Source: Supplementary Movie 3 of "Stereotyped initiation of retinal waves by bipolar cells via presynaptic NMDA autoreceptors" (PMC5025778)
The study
The authors image calcium and record electrically in the retina of living zebrafish larvae, about 2.5-3.5 days old, to study spontaneous activity in the developing retina and the part played by bipolar cells.

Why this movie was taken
It is an optogenetic test in a larva of the line Tg(Ribeye:ChR2-CFP,Gal4-VP16xfz43,UAS:GCaMPHS). Bipolar cells carry ChR2-CFP, a light-gated channel that depolarises them, and GCaMPHS, a calcium sensor that brightens when calcium rises. A 0.5 s pulse of 440 nm laser was aimed at bipolar cell axon terminals within a 20 µm circle, three times at each of four retinal regions (temporal, dorsal, nasal, ventral). White dots mark the stimuli. Single panel, one eye; in the paper's figures dorsal is up and temporal is right, presumably also here. The signal is in pseudocolour, apparently dark blue for low; the exact scale is not stated. Clock in seconds, 0.0 to 300.3 s. No scale bar seen in the frames supplied.

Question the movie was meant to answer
Does calcium in bipolar cells change after local laser stimulation, where and how far, and does the response depend on the region stimulated?

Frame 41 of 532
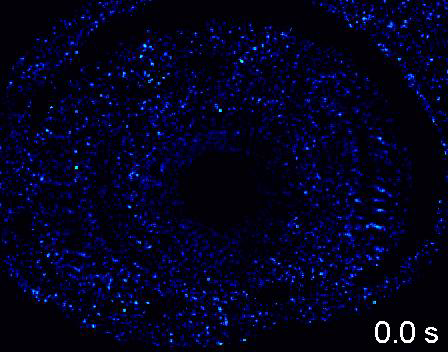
The retina of this larva wraps around the dark, unlabelled lens. Bipolar cells span its middle layer radially: their dendrites meet photoreceptors on the outer side, and their axons end in the inner plexiform layer, where they contact amacrine and ganglion cells. When a bipolar cell depolarises, voltage-gated calcium channels open at its terminal and calcium triggers glutamate release from ribbon synapses. In developing retinas of other vertebrates, such glutamate release can drive spontaneous waves before vision matures.

The experiment will open ChR2 in a small patch of terminals and ask whether the resulting depolarisation raises calcium only there or recruits neighbouring bipolar cells, and whether retinal regions differ in excitability. GCaMPHS reports the calcium rise, although ChR2 itself passes some calcium.

At 0.0 s the bipolar population appears to be at rest. No stimulus dot is present, and GCaMPHS shows only low, scattered signal around the retina, with no coherent active patch or travelling front. A few short radial streaks in the temporal retina follow the orientation of bipolar cells, so they may be slightly more active cells there, but a single frame cannot separate this from noise or slight tissue movement. Similar speckle outside the eye suggests that much of the faint signal is background.

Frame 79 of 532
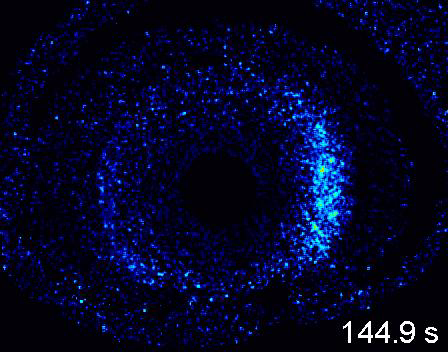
Bipolar terminals in the temporal retina have answered two laser pulses, and the second time the activity reached much further. The first dot marks the temporal inner plexiform layer, where the axons end, at 3.5 s. By 4.2 s GCaMPHS rises in a short band confined mainly to the inner, probably ON, sublayer. Over the next 2 s the patch moves about 30 degrees dorsally along that layer while its starting point empties, and it is gone by 7.7 s. Neighbouring terminals therefore fire in turn after the 0.5 s pulse is over, like a small wave that soon fails, probably passed on by glutamate spillover or gap junctions.

The clock then skips from 21.0 to 140.0 s, with the retina quiet on both sides. A second dot marks the same site at 143.5 s. Only temporal terminals rise at 144.2 s. By 144.9 s their band is longer and fills both sublayers, and a fainter arc has joined along the ventral and nasal retina, so nasal activity follows temporal. Such different reach from the same site suggests that network state decides how far excitation spreads.

The radial streaks I suggested were active bipolar cells lie outside this band, stay in place and did not change with the first response, so they are more likely resting fluorescence.

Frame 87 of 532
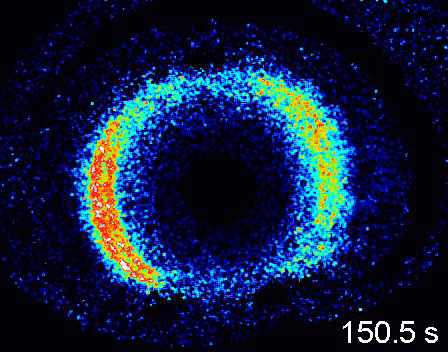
The bipolar population has gone from a regional response to near-global activation, and terminals far from the temporal band now carry the highest GCaMPHS signal. Temporal terminals were clearly ahead at 144.9 s. By 145.6 s a faint dorsal arc joins them to the nasal side, and by 147.0 s the nasal to ventronasal terminals rival or exceed them. The nasal arc then climbs more slowly to 150.5 s, while temporal activity plateaus and its peak shifts dorsotemporally.

Nasal terminals brighten almost together along their length, and before the dorsal bridge is clear, so I cannot trace a clean travelling front. A nasal rise lasting seconds outlives the 0.5 s temporal pulse at 143.5 s and is too late for sensor decay alone. The pulse therefore seems to have set off self-sustaining recruitment, probably through glutamate spillover or gap junctions.

At 147.0 s the nasal signal forms two parallel bands, probably terminals in the OFF and ON sublayers. Ventral terminals stay weak, through lower excitability or sparser labelling.

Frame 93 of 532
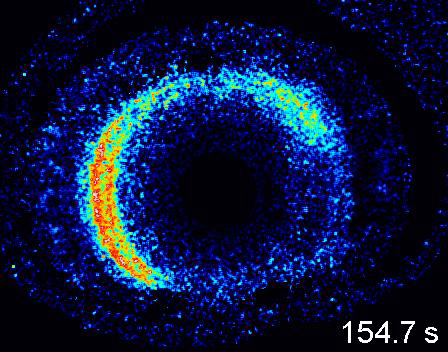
The bipolar population is now switching off region by region, starting with the temporal terminals that led the response. GCaMPHS there declines gradually until about 152.6 s, then falls to about a fifth of its peak by 154.7 s, while dorsotemporal terminals stay active and the nasal arc dims only slightly. The active/quiet boundary sits along the dorsotemporal retina, so recovery roughly repeats the order of recruitment, as expected if each region sustains activity for a limited time. A shorter or weaker temporal drive would look similar.

The slow-then-fast decline suggests that calcium entry persisted and then stopped, leaving pumps and exchangers to clear the terminals. Amacrine inhibition, calcium-channel inactivation or vesicle depletion could each end the drive; the movie cannot separate them. The still-active dorsal terminals do not re-excite the temporal ones, which may be refractory.

The outer retina now carries a late signal as well. It is faint but well above its earlier level: it is highest temporally at about 151.9 s, then more than doubles outside the nasal band by 154.0 s. This is possibly calcium in bipolar somata or in dendrites near the photoreceptors, lagging the terminals by several seconds.

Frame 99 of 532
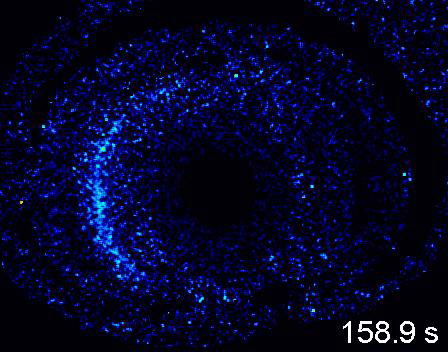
The bipolar population is ending its event, with the nasal terminals, which joined late, the last to recover. Shut-off creeps along the plexiform layer: dorsotemporal terminals halve at about 155-156 s, dorsal ones just after, and the former are close to background by 158.2 s. Nasal terminals hold high GCaMPHS until about 156.1 s, then fall to a thin residue by 158.9 s. The sequence from temporal to dorsotemporal to nasal supports the idea that each region sustains calcium entry for a limited time.

Most of the nasal arc dims together, its ventral end up to about 1 s earlier, so its terminals probably lose their drive nearly in step and clear calcium in parallel. The fall over two to three seconds combines calcium extrusion with sensor decay, so true calcium probably drops sooner. Both nasal sublayer bands decline, leaving mainly the outer one by 158.9 s; a largely shared shut-off could come from inhibition or loss of excitatory drive.

The outer-retina signal beyond the nasal band also fades, more slowly than the terminals, favouring cellular calcium over noise. No activity restarts in the quiet temporal retina.

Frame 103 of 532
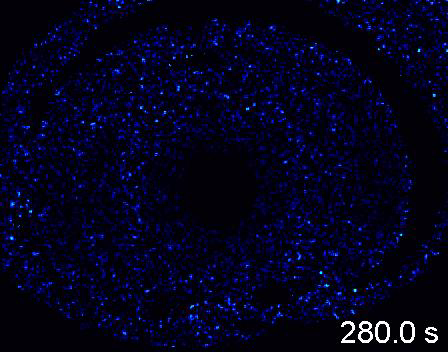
The last active bipolar terminals have returned to rest. The thin nasal band at 158.9 s loses most of its GCaMPHS signal by 159.6 s and cannot be told from background by 161.0 s. It fades along its whole length in about a second, as expected once calcium entry has stopped and pumps, exchangers and sensor unbinding set the pace. No other region reignites.

The clock then skips to 280.0 s, where all regions are quiet. The terminals therefore show no lasting rise in calcium, although activity during the gap cannot be excluded.

Both temporal responses so far began within one frame of a stimulus dot, so the laser very probably triggered them, yet one stayed local for about 3 s and the other spread around most of the eye for about 16 s. The pulse seems to tip a network with its own dynamics rather than set the size of the response. A third temporal pulse would show whether wide recruitment recurs.

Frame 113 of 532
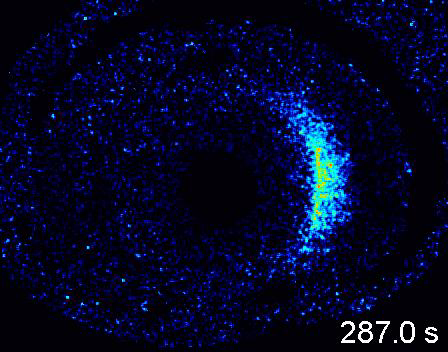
The laser has again directly triggered temporal bipolar terminals. All regions are quiet until the stimulus dot marks the temporal inner plexiform layer at 284.9 s. By 285.6 s GCaMPHS rises weakly and patchily at that site and to either side, most clearly just dorsal to it. By 287.0 s a strong temporal arc has formed, several dot widths long if the dot is drawn to scale.

The first patches already extend past the dot, so scattered light may contribute. Yet signal keeps climbing and lengthening well after a 0.5 s pulse, suggesting voltage-gated calcium entry and recruitment of neighbours beyond direct ChR2 current, with some lag from the sensor. The highest signal hugs the inner side of the band, perhaps ON terminals, the sublayer that also carried the first local response.

As in both earlier temporal trials, the rise follows the dot by one frame, here with the dot at 4.9 s into its segment rather than 3.5 s, so the response tracks the pulse and not the clock. Nasal terminals remain quiet 2.1 s after the dot, unlike in the second trial, where they were faintly active after 1.4 s, so similar temporal drive need not recruit them, at least this soon.

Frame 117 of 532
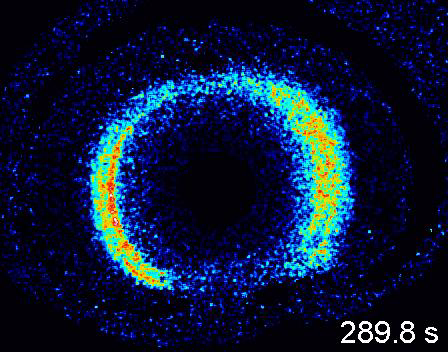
The temporal laser response has become near-global, as in the second trial, so a local pulse can recruit bipolar terminals across the eye. This time a front can be followed. Activity leaves the temporal terminals both ways, reaching dorsotemporal retina at 287.0 s and the dorsal pole at about 288.4 s, roughly 35 µm/s if the dot is 20 µm wide, with a fainter advance on the ventral side. Temporal signal levels off from about 288.4 s. In that same frame nearly the whole nasal arc appears, about 3.5 s after the dot, against 1.4 s in the second trial. By 289.8 s the nasal terminals exceed the temporal ones.

That delay argues against scattered laser light opening nasal ChR2 directly. Excitation probably spreads through glutamate spillover or gap junctions, and voltage-gated calcium entry then amplifies it locally. The front is gradual on the temporal side, whereas the nasal terminals ignite almost in step at 0.7 s per frame, so they are probably more tightly coupled or closer to threshold.

Two nasal sublayers rise together, the inner, probably ON, more strongly. Ventral terminals again stay weak. My earlier suggestion that this temporal drive need not recruit nasal terminals was premature: they simply joined later.

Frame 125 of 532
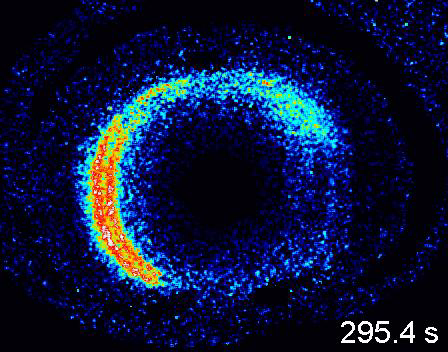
The bipolar population is now switching off where the laser first drove it, while distant terminals are still fully active. Temporal GCaMPHS sags gradually until 293.3 s, then collapses by 294.7 s, leaving thin strands along the plexiform layer and a faint ventrotemporal remnant. Dorsotemporal terminals dim but stay active beyond a fairly sharp boundary, as in the second trial.

Temporal activity lasted about 9 s here and roughly 10 s in the second trial, both far longer than a 0.5 s pulse, so local circuitry probably sets the duration. The first, local response was over in about 3 s, so my idea of a limited active period needs qualifying: wide recruitment may prolong it through mutual excitation.

Nasal terminals climb until about 292.6 s and then hold near the top of the scale, while dorsonasal signal keeps rising. The outer nasal band, probably OFF terminals, catches up with the inner one within a few seconds. This driver line labels both ON- and OFF-stratifying bipolar cells [PMC3224687], and the order resembles the ON-before-OFF firing of ganglion cells in mouse glutamatergic waves, about 1 s apart [PMC4861735], although the sublayer identities here are inferred.

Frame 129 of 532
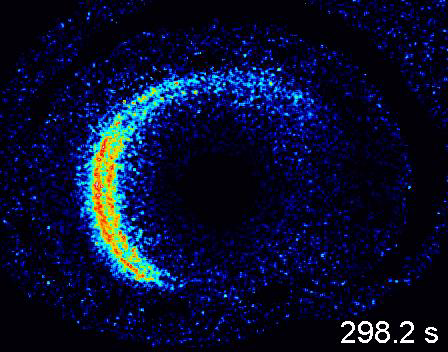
The bipolar population is completing its regional shut-off in the same order as in the second trial, with nasal terminals now the last strongly active group. Shut-off creeps along the plexiform layer from the temporal side: dorsotemporal GCaMPHS halves at about 296-297 s, terminals nearer the dorsal pole about a second later, and only a faint haze is left there at 298.2 s. The ventrotemporal remnant is lost by about 297.5 s. Calcium entry has probably stopped in these regions in turn, leaving extrusion and sensor unbinding to set each decline.

Nasal terminals leave their plateau and dim moderately along the whole arc, about 10 s after joining. Temporal terminals lasted about 9 s, so similar durations in regions recruited seconds apart favour a local time limit, such as inhibition, calcium-channel inactivation or vesicle depletion, over one eye-wide stop signal. Both nasal sublayers decline together; the outer, probably OFF, stays slightly higher in places, which fits its later rise but is a small difference. The nasal arc keeps its sharp ventral edge, and no quiet region reignites.

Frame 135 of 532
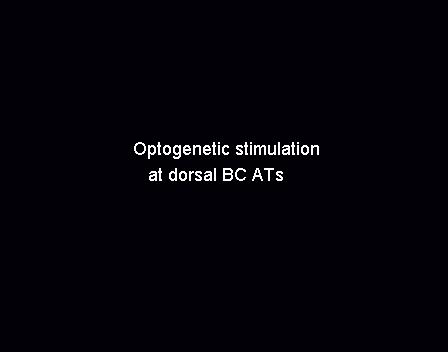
The nasal terminals now shut down, returning the whole bipolar population to rest about 16 s after the 0.5 s laser pulse. GCaMPHS falls along the nasal arc from 298.2 s and is nearly at background by 301.0 s, while the dorsal haze also fades. As in the second trial, most of the arc dims in place, so calcium entry probably stops across it almost together, leaving extrusion and sensor unbinding to set the pace.

The inner, probably ON, band loses signal first, and by 300.3 s only a thin outer, probably OFF, band remains. This corrects my note that the sublayers decline together: the later-rising one also ends later. Higher starting calcium or slower clearance there could also explain that.

The title card moves the laser to dorsal terminals, closing three temporal trials that gave one small travelling response, then two near-global ones. Dorsal trials will test whether wide recruitment depends on where excitation starts.

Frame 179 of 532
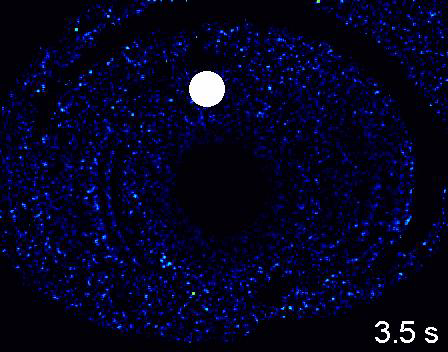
The laser is now aimed at dorsal bipolar terminals, but no calcium response is visible yet. The stimulus dot sits over the dorsal inner plexiform layer at 3.5 s on a restarted clock, and GCaMPHS around it, like that in the temporal, nasal and ventral retina, stays at scattered background. ChR2 opens within milliseconds, so these terminals are probably depolarising already, while calcium build-up and sensor binding take longer. The dot also hides the target itself, so only spread beyond it could be seen. After each temporal dot, signal first appeared one frame (0.7 s) later, so this silence does not show that dorsal terminals are less excitable.

The quiet baseline means that any band appearing next to the dot can be credited to this pulse. The first temporal pulse also came at 3.5 s, so the two first trials can be compared directly. The dot spans roughly a twelfth of the eye's width, plausible for 20 µm in a larval eye, so it is probably drawn to scale.

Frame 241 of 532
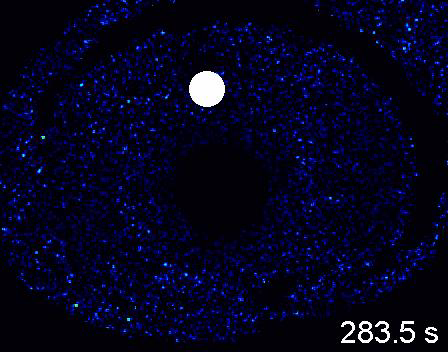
Dorsal bipolar terminals have now taken two laser pulses without setting off a wide calcium event, and a third has just been delivered at 283.5 s. Each of the first two gave a brief local response: one frame after the dots, at 4.2 and 144.2 s, a diffuse patch of signal surrounds the target, and it is gone 0.7 s later. It spreads across several retinal layers rather than hugging the plexiform layer, so stray stimulation light may contribute alongside ChR2-driven calcium. After the second pulse a very faint arc also drifts through the dorsonasal plexiform layer at about 145.6-146.3 s, near the noise, as if excitation began to travel and failed. All regions are quiet from then until the third pulse.

Local dorsal drive was therefore not enough for a population event on these two trials, although dorsal terminals joined, faintly, when temporal activity spread. Lower intrinsic excitability, stronger amacrine inhibition or sparser ChR2 could each explain that, but so could network state, since the first temporal pulse also failed to spread widely. Pulses about 140 s apart make refractoriness less likely, since similarly spaced temporal trials still gave wide responses.

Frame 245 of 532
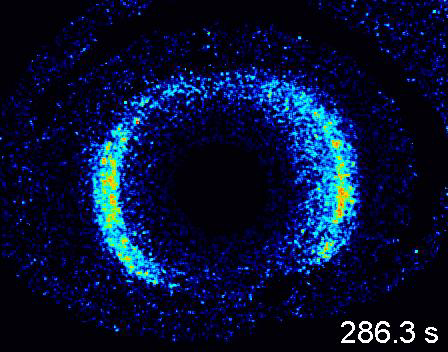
Dorsal bipolar terminals have now triggered a near-global event, so the region can initiate, but not with every pulse. At 284.2 s a diffuse patch appears around the dorsal target, little stronger than the patches that led nowhere after the first two pulses. By 284.9 s, instead of simply fading, it has given way to activity along much of the nasal arc and a fainter dorsotemporal patch, and temporal terminals follow at 285.6 s. By 286.3 s nasal and temporal terminals far exceed the dorsal ones.

This order fits excitation leaving the dorsal site both ways around the plexiform layer, nasal side first, probably through glutamate spillover or gap junctions, with regenerative calcium entry downstream. Nasal terminals joined 1.4 s after the dot, within the 1.4-3.5 s range after temporal pulses. In the temporal retina the outer sublayer, probably OFF, lights first, whereas the inner one led when the laser was aimed there. Weak dorsal calcium evidently suffices to pass excitation on; sparser labelling could also make it look weak. Similar local patches with such different outcomes suggest a threshold near the pulse's strength, with network state deciding. Most ventral terminals remain quiet.

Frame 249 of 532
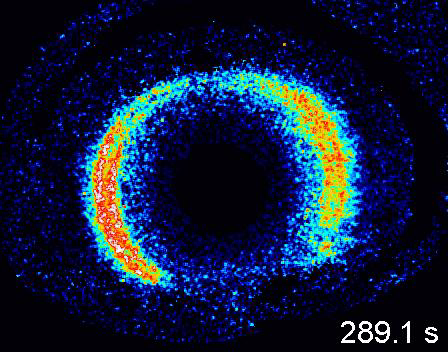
The bipolar population is now amplifying the dorsally triggered event, and each region appears to follow its own course whichever site started it. Nasal terminals climb steeply and reach the top of the GCaMPHS scale by about 288.4 s, roughly 3.5 s after joining, close to the 4 s they took in the third temporal trial. Temporal terminals level off lower, by about 287.7 s, as signal builds dorsotemporally. Dorsal terminals rise slowly and stay weaker, although the laser was aimed there. The final level therefore probably reflects local voltage-gated calcium entry and recurrent glutamate excitation rather than ChR2 drive, although regional sensor expression could also set it.

In the nasal arc the inner, probably ON, sublayer is higher at 287.0 s and the outer, probably OFF, catches up by 288.4 s, as after temporal stimulation. Temporally the order is reversed: the outer sublayer starts ahead and the inner fills in by 287.0 s. Inner-first activation is therefore not a rule for the whole eye; how excitation reaches a region may decide which sublayer fires first. Ventral terminals show only faint speckle beyond the arc's sharp edge. A haze also grows on the lens side of both arcs; scattered fluorescence could explain it.

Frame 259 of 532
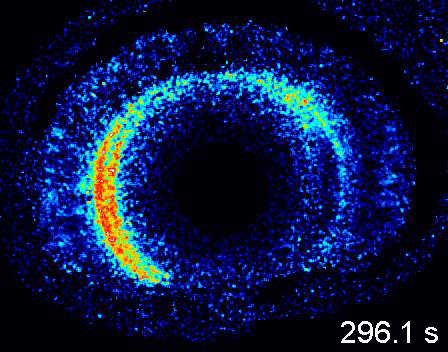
The bipolar population is shutting down from the temporal side again, although this event began dorsally and nasal terminals joined slightly before temporal ones. Temporal GCaMPHS sags from about 291.2 s, then collapses between 294.0 and 296.1 s, roughly 10 s after recruitment. Dorsotemporal terminals fade more slowly, and the nasal arc dims only slightly after 11 s. Recovery therefore does not simply repeat recruitment order, as I suggested earlier; each region probably has its own limit, set by inhibition, calcium-channel inactivation or vesicle supply.

The temporal remnant is mainly a thin outer strand, probably OFF terminals, extending the late outer-band ending seen nasally.

Calcium also seems to rise late in the outer retina: radial streaks appear temporally by 290.5 s, then nasally and dorsally, persisting while temporal terminals empty. This strengthens my tentative reading of the flecks as bipolar dendrites, or somata, which may load and clear calcium more slowly than terminals. Calcium in other labelled cells remains possible.

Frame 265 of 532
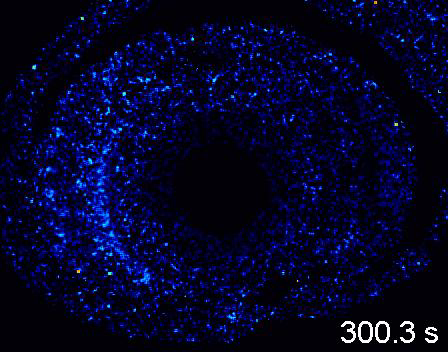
The bipolar population returns to rest about 17 s after the dorsal pulse, nasal terminals again recovering last. Dorsotemporal and dorsal terminals lose GCaMPHS signal steadily and are near background by 298.9-299.6 s. Nasal terminals stay high until about 297.5 s, then fall to a thin outer, probably OFF, strand at 299.6 s and a residue at 300.3 s. Calcium entry has probably stopped along the arc, leaving pumps, exchangers and sensor unbinding to clear it; the outer strand again outlasts the inner.

Nasal terminals joined roughly 3.5 s earlier than in the third temporal trial but ended less than 1 s earlier, which weakens my idea of a fixed local time limit; continuing input from other active regions may help set the duration.

Radial streaks link the nasal terminals to the outer retina near 296.8 s, fitting bipolar axons and somata: this driver line was described as labelling bipolar cells, with somata in the inner nuclear layer and dendrites in the outer plexiform layer [PMC3224687], so glia, which share that orientation, are a less likely source. Temporally, outer signal outlasts the emptied terminals until about 298.2 s, consistent with slower clearance there.

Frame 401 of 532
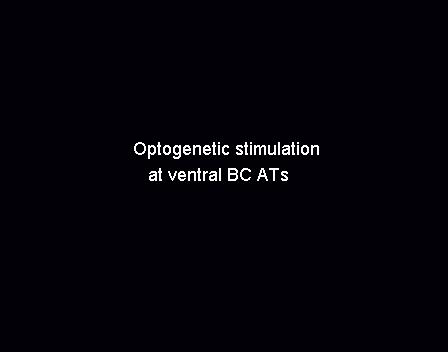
Nasal bipolar terminals have now been stimulated three times, and their response grew with repetition from nothing detectable to a near-global event. The pulse at 3.5 s gives no visible calcium rise. After the pulse at 144.2 s only a faint nasal arc appears, at 145.6-147.0 s, spreading toward the dorsonasal retina before it fails. The pulse at 284.2 s lights a thin nasal arc, much longer than the dot, by 284.9 s. Dorsonasal terminals follow at 285.6 s, and temporal terminals at 286.3 s along most of their length at once, outer sublayer first. Excitation therefore leaves the nasal side probably through glutamate spillover or gap junctions, then ignites the opposite side.

Temporal terminals joined last yet empty first, halving by about 295 s, while nasal terminals joined first and empty last, near 300 s. Shut-off order is therefore set by region, not by who started. The outer retina brightens late again, most strongly on the temporal side.

The title card then moves the laser to ventral terminals, which stayed weak in every wide event. A local rise there would show that they carry ChR2 and sensor; silence would be ambiguous, since low excitability and sparse expression look alike.

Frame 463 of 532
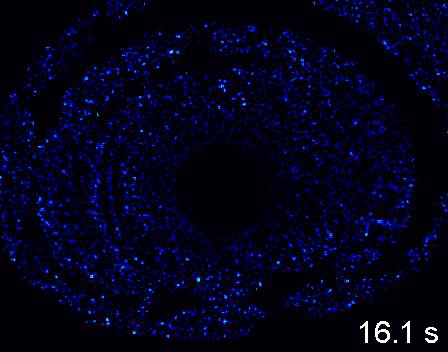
Ventral bipolar terminals have taken their first pulse with only a brief local response. The stimulus dot marks the ventral inner plexiform layer at 3.5 s on a restarted clock. At 4.2 s a diffuse patch of signal surrounds the target, within about 20 µm if the dot is to scale, and by 4.9 s it is gone. It resembles the one-frame patches after dorsal pulses and covers more than the plexiform layer, so it may be ChR2-driven calcium, stray stimulation light, or both. No arc follows, and GCaMPHS shows only scattered background around the retina to 16.1 s, when nasal terminals would still be lit if a near-global event had begun.

This does not yet single out ventral terminals as inexcitable, because the first pulse in every other region also failed to spread widely. If the patch is calcium, ventral terminals carry both ChR2 and sensor, and what they lack is onward transmission.

Faint thin nasal lines are already present before the pulse and do not grow, so they probably reflect resting fluorescence or slight tissue movement rather than recruitment.

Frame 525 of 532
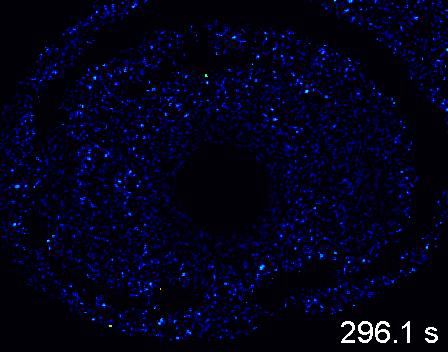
Ventral bipolar terminals have come through their second and third pulses without starting a wide event, but after the third a partial wave appeared in the nasal retina. The pulse at 143.5 s is followed only by a diffuse local patch at 144.2 s, gone in the next frame. After the pulse at 284.2 s no local rise is visible at all; instead, at 286.3 s a weak arc of GCaMPHS appears along the nasal plexiform layer, including its ventronasal part. It peaks at 287.0 s at a few per cent of the usual nasal plateau on the display scale, and has vanished by 288.4 s.

The 2.1 s delay lies within the range seen for spread to distant terminals in earlier trials, so ventral excitation may have reached nasal terminals without raising visible ventral calcium. A spontaneous event falling there by chance is possible, though no such arc appears in the footage away from a pulse. Either way the nasal terminals were only briefly excited, and temporal and dorsal terminals did not join, so recruitment stayed below what a self-sustaining event needs. Elsewhere GCaMPHS stays at scattered background.

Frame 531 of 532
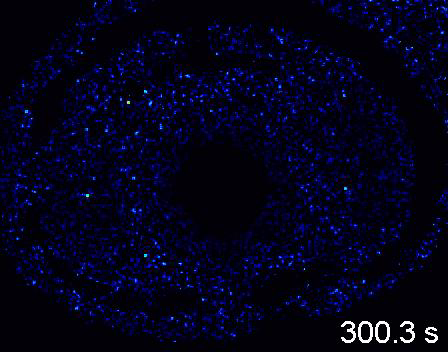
The bipolar population stays at rest to the end of the ventral series. From 296.1 to 300.3 s GCaMPHS shows no arc, patch or residue anywhere in the retina, and the isolated bright specks last one frame and do not recur in place, so they are noise. This window covers about 12 to 16 s after the third ventral pulse, when nasal terminals were still emptying after the wide dorsal and nasal events, so the brief nasal arc was not the start of a delayed wide event.

Across the movie, a local pulse recruited terminals around most of the eye in two of three temporal trials, one of three dorsal, one of three nasal and no ventral trial. That may reflect regional differences in excitability, coupling or ChR2 level, but zero of three barely differs from one of three. Trial order matters at least as much: the first pulse never spread widely in any region, and the third gave the widest spread or matched it. Repetition, or a slow change in network state, may therefore lower the threshold for a wave.

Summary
Bipolar cells carry signals from photoreceptors to amacrine and ganglion cells, releasing glutamate when calcium enters their terminals in the inner plexiform layer. Here ChR2 depolarised a small patch of terminals, and GCaMPHS showed whether calcium rose there and elsewhere.

Twelve pulses, three per region, gave responses from nothing to near-global. The first temporal pulse (3.5 s) raised a patch that moved dorsally and died within about 3 s; the second (143.5 s) and third (284.9 s) spread to the nasal terminals. Dorsal pulses gave one-frame local patches, and the third (283.5 s) set off a wide event. Nasal pulses gave nothing, a faint arc, then a wide event (284.2 s). Ventral pulses gave two one-frame patches, then a weak nasal arc about 2 s after the third (284.2 s).

All four wide events lasted about 16-17 s, far longer than the 0.5 s pulse, and nasal terminals were strongest and last to recover. The pulse therefore probably tips a self-sustaining network, through glutamate spillover or gap junctions plus voltage-gated calcium entry, until inhibition, channel inactivation or vesicle depletion ends it. The movie does not identify these mechanisms.

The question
Largely answered for the first two parts. Local stimulation can raise bipolar calcium, starting at or beside the dot within one or two frames and sometimes spreading around most of the eye (frames 77-87 and 110-117 temporal, 241-249 dorsal, 375-382 nasal). Every wide event followed a dot, and no arc appeared in the footage away from a pulse. In one trial a front could be followed from temporal to dorsal retina at roughly 35 µm/s (frames 111-115).

Dependence on region is suggested, not shown. Wide events followed two of three temporal, one of three dorsal, one of three nasal and no ventral pulses, in one larva. The one-frame dorsal and ventral patches could include stray stimulation light. No ChR2-negative laser control is shown. Two companion movies without ChR2 show spontaneous waves that also start temporally, so the laser probably recruits the retina's own wave circuit.

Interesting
In every region the first pulse never spread widely, and the third gave the widest spread or matched it (dorsal: patch, patch with a faint arc, wide; nasal: none, faint arc, wide; ventral: patch, patch, nasal arc). Repeated pulses may prime the network. The pattern is clear, its cause not; randomising site and order, with longer rests, would test it.

Temporal terminals empty before nasal ones in all four wide events, even when nasal terminals fired first (frames 375-399). The spontaneous waves in a ChR2-free larva also clear temporally first. Shut-off thus seems set by region, perhaps by inhibition or vesicle supply; I am fairly confident of the order. Blocking GABA and glycine receptors would test the cause.

The nasal arc ends sharply at the ventral retina (frame 259), yet spontaneous waves cross the ventral retina in other larvae, so this is probably not a general barrier. Patchy sensor expression, known for this driver line [PMC3224687], or local inhibition could explain it; imaging ChR2 and sensor expression would help.

Inner, probably ON, terminals lead in the temporal retina under the laser and are first to brighten strongly in the nasal arc when it is excited from afar, but outer ones lead temporally when excitation arrives from elsewhere (frames 245, 379). The late outer-retina signal also occurs without ChR2 and fits bipolar somata or dendrites. The timing is fairly clear, the identities tentative; type-specific bipolar sensors would test this.

